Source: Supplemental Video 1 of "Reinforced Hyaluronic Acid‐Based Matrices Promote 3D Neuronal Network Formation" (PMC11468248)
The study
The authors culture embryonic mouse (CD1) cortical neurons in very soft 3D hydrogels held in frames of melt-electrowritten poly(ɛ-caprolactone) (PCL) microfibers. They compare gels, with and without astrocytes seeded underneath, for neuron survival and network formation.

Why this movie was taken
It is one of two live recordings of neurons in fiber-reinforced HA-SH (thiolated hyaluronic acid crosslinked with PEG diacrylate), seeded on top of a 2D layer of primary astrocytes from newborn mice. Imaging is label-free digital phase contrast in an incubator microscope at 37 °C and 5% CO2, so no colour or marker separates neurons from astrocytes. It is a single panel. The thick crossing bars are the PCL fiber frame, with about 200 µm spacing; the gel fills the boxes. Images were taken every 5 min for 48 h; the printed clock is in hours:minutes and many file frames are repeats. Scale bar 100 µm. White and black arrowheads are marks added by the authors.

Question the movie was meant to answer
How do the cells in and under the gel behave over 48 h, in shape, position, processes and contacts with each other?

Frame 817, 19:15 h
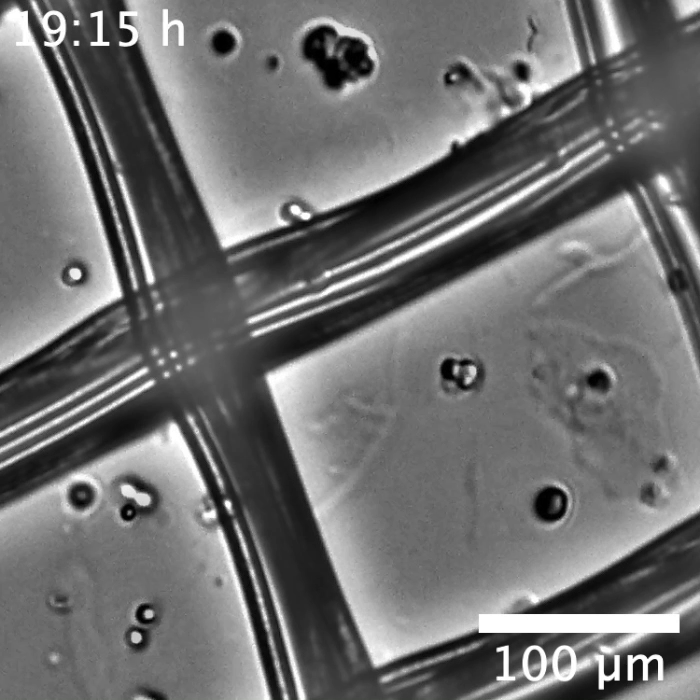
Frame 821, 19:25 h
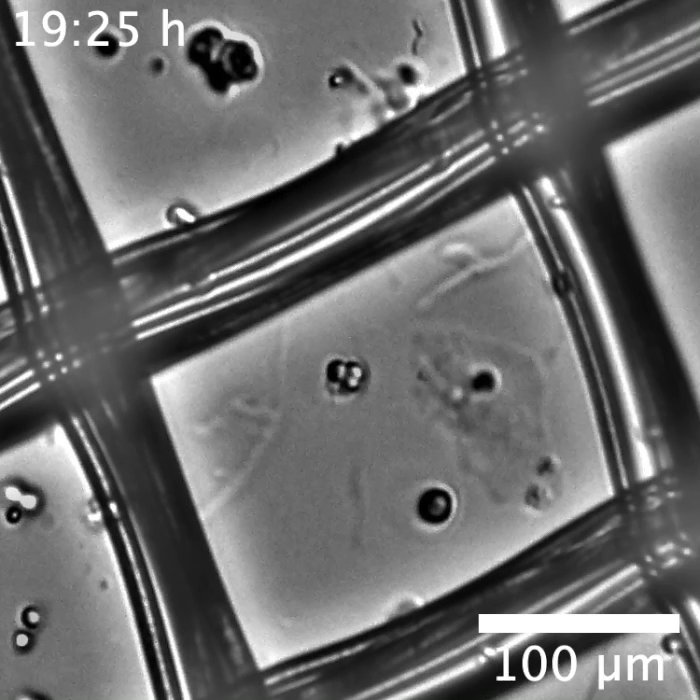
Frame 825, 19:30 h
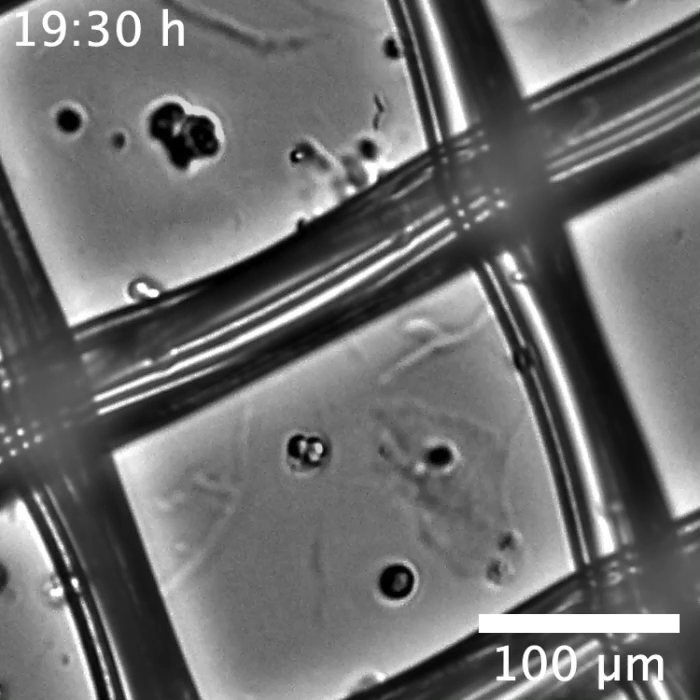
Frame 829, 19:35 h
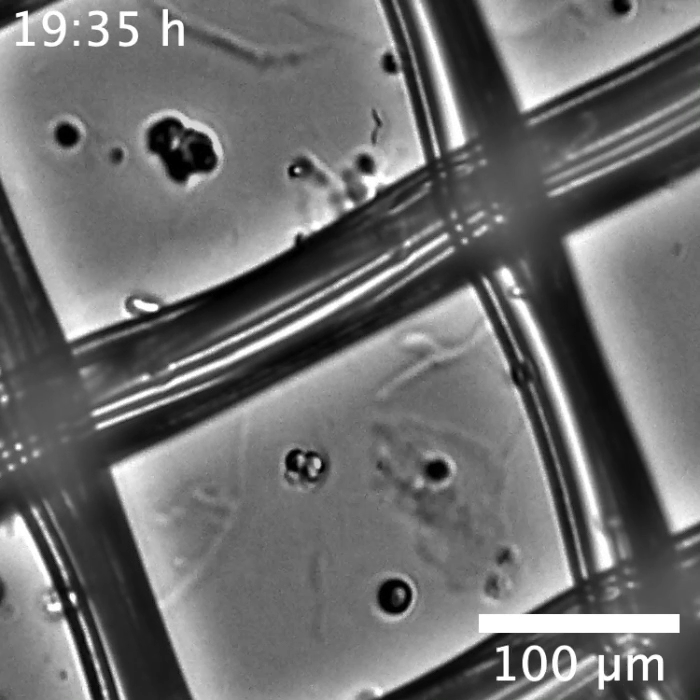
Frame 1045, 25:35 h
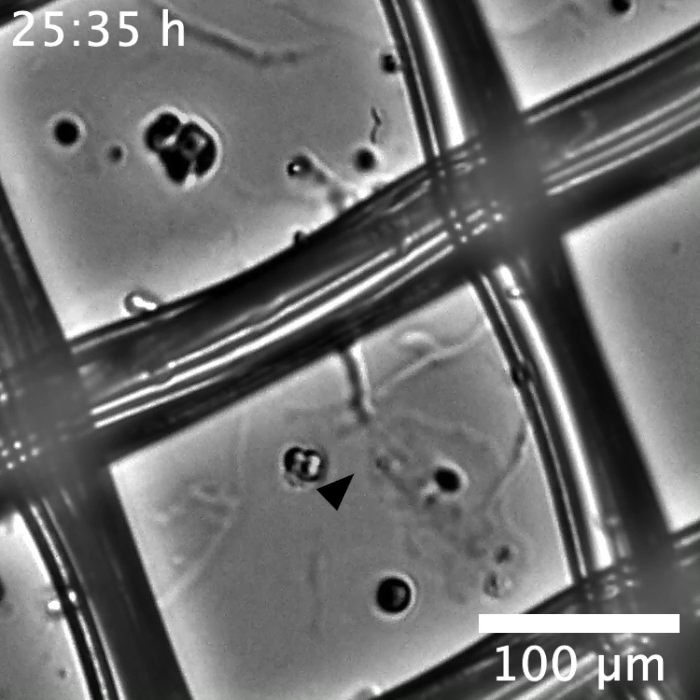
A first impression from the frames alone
A cell appears to cross under or over a whole PCL fiber bundle and enter the next box. Frames: the folded cluster reaches out along the fiber at 21:55. A rounded body sits at the fiber edge around 22:35-23:15, with a break in the fiber's bright outlines in line with it. The body is then gone, a process grows from the opposite edge from about 23:35, and a dark cell body occupies that process by 27:25. Inference: one cell left a cluster, rounded up, traversed the bundle and re-extended. The fibers would then be permeable crossings, not walls, and this motile cell would come from the seeded cluster, not from the astrocyte bed. The cell is hidden during the crossing, so continuity is not proven.

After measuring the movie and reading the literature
Brain cells squeeze through a scaffold's fiber wall
In one 48-hour recording two cell bodies came out of the same plastic fiber wall into a gel box, but neither was followed all the way from the neighbouring box, and the cell seen entering the wall was more likely the second to emerge than the first.

Two cell bodies come out of one PCL fiber bundle into the lower box, but neither was followed without a gap from the upper box. That test cannot be done: about 24 um of fiber is opaque, and a direct search there found nothing above control.

The first reader saw a rounded cell vanish at one side of the bundle and a cell body appear at the other, and joined them. The events are real. The joining is doubtful.

With the frames registered, the bundle straightened and empty fiber subtracted, a body shows as a break in the fiber's outlines. One break, A, drifts from 18 px above the bright line at 19:34 to 20 px below it at 24:43, and leads to a process and then a soma at 26:30-27:15. A cell body therefore moved through part of the bundle. Empty fiber reads about 130-420 units and A up to 24030.

A was in the bundle before the rounded cell, B, reached the edge, and both are visible from about 22:00 to 23:22. After B goes, A declines. A dark lens extends left from B's position to s 181-187 px and fades by about 24:15. Within about 20 minutes a second disturbance grows at s about 194 px (587 units at 24:16, 3069 at 24:49), stays for most of a day, moves to the lower side, and a second soma emerges at about 42-43 h. I therefore favour two cells, B being the second, at about 60%.

Several results pull the other way. A peaks just as B vanishes, as it would if one cell slid into its own process. The lens holds only about a tenth of B's signal. The second disturbance's early rise overlaps with slight bundle motion. A knob on the upper edge changes at about 26:10 and another object arrives at 30-32.5 h, so bodies on the upper side cannot be strictly counted. The one-cell version keeps about 25%.

Cell type, depth, route and cause are untested. Astrocytes here also migrate and gather at fibers, so "from the seeded cluster, not the astrocyte bed" is not shown. Video 2 has no soma crossing: one neurite crosses, and one body reaches an edge and returns.

The paper already states that gel and neurites pass between PCL layers, and its SEM shows gaps. All eight numbered figures and the supplement were opened; none shows a cell body passing a bundle. Saltatory migration of cortical neurons is known (PMC2440755). What remains is a small extension, from neurites to perhaps cell bodies, in one bundle.

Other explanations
(1) The first reader's version, with B as the soma of the cell that emerges at 27 h and A as its swollen leading process (about 25%). For: A and B line up at s about 285 px at 22:30, A peaks as B vanishes (23:22), a process reaches below while B is above, and saltatory neurons move this way. Against: A falls after 23:22 (18053, 13944, 11220 by 24:02) with no second blob following; a lens extends left; B-prime needs another source.

(2) No cell crossed from box to box: both emerging cells were already on the fiber and B stayed hidden at its upper edge (about 15%). For: about 24 um is unseen and A's origin is unknown. Against: B-prime rises within about 20 min of B's lens fading.

(3) An optical ghost of B seen through the fibers (under 3%). Against: A outlives B and leads into a real soma.

(4) Stage shift, splice or repeats. Against: the field jump ends at 19:35, and frame differences stay about 2.3-3.2 apart from a bump at frames 889-893.

(5) Neuron or astrocyte: undecided. A leading process followed by a soma jump fits a neuron; astrocytes here migrate and gather at fibers.

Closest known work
Nearest: PMC11468248 (the source, opened): same frames; gel and neurites pass between layers, and astrocytes migrate and gather at fibers. Left as new: live movement of whole cell bodies through a bundle, 2 bodies in 1 bundle, with neither followed end to end.
PMC2440755 (opened by passages): embryonic mouse cortical neurons cluster, then migrate in saltatory steps on cell-made fiber fascicles at about 46-53 um/h. Same cell class and kind of movement; no PCL wall or gel.
PMC11469053 (opened by passages): spinal cord neurons in Matrigel with PCL frames; crossing not mentioned in the passages seen.
PMC7490296, PMC7642122 (not opened, abstracts only): leading process, then soma translocation.

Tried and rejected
Ghost image (A outlives B). Splice or frame jump. Following B through the opaque lane: nothing above control, untestable. Tracing A before 19:15: disturbances move in the bundle near the folded cluster at about 10:30-18 h, origin not fixed. A strict body-conservation argument was weakened: the upper-edge knob changes after about 26:10 and another object arrives at 30-32.5 h, so the upper side is not a closed count. In a check, B's energies include about 11000 from that knob; a check removes it until about 25:50, and its later B values reflect the knob, not a cell. Video 2: no soma-like body crosses.

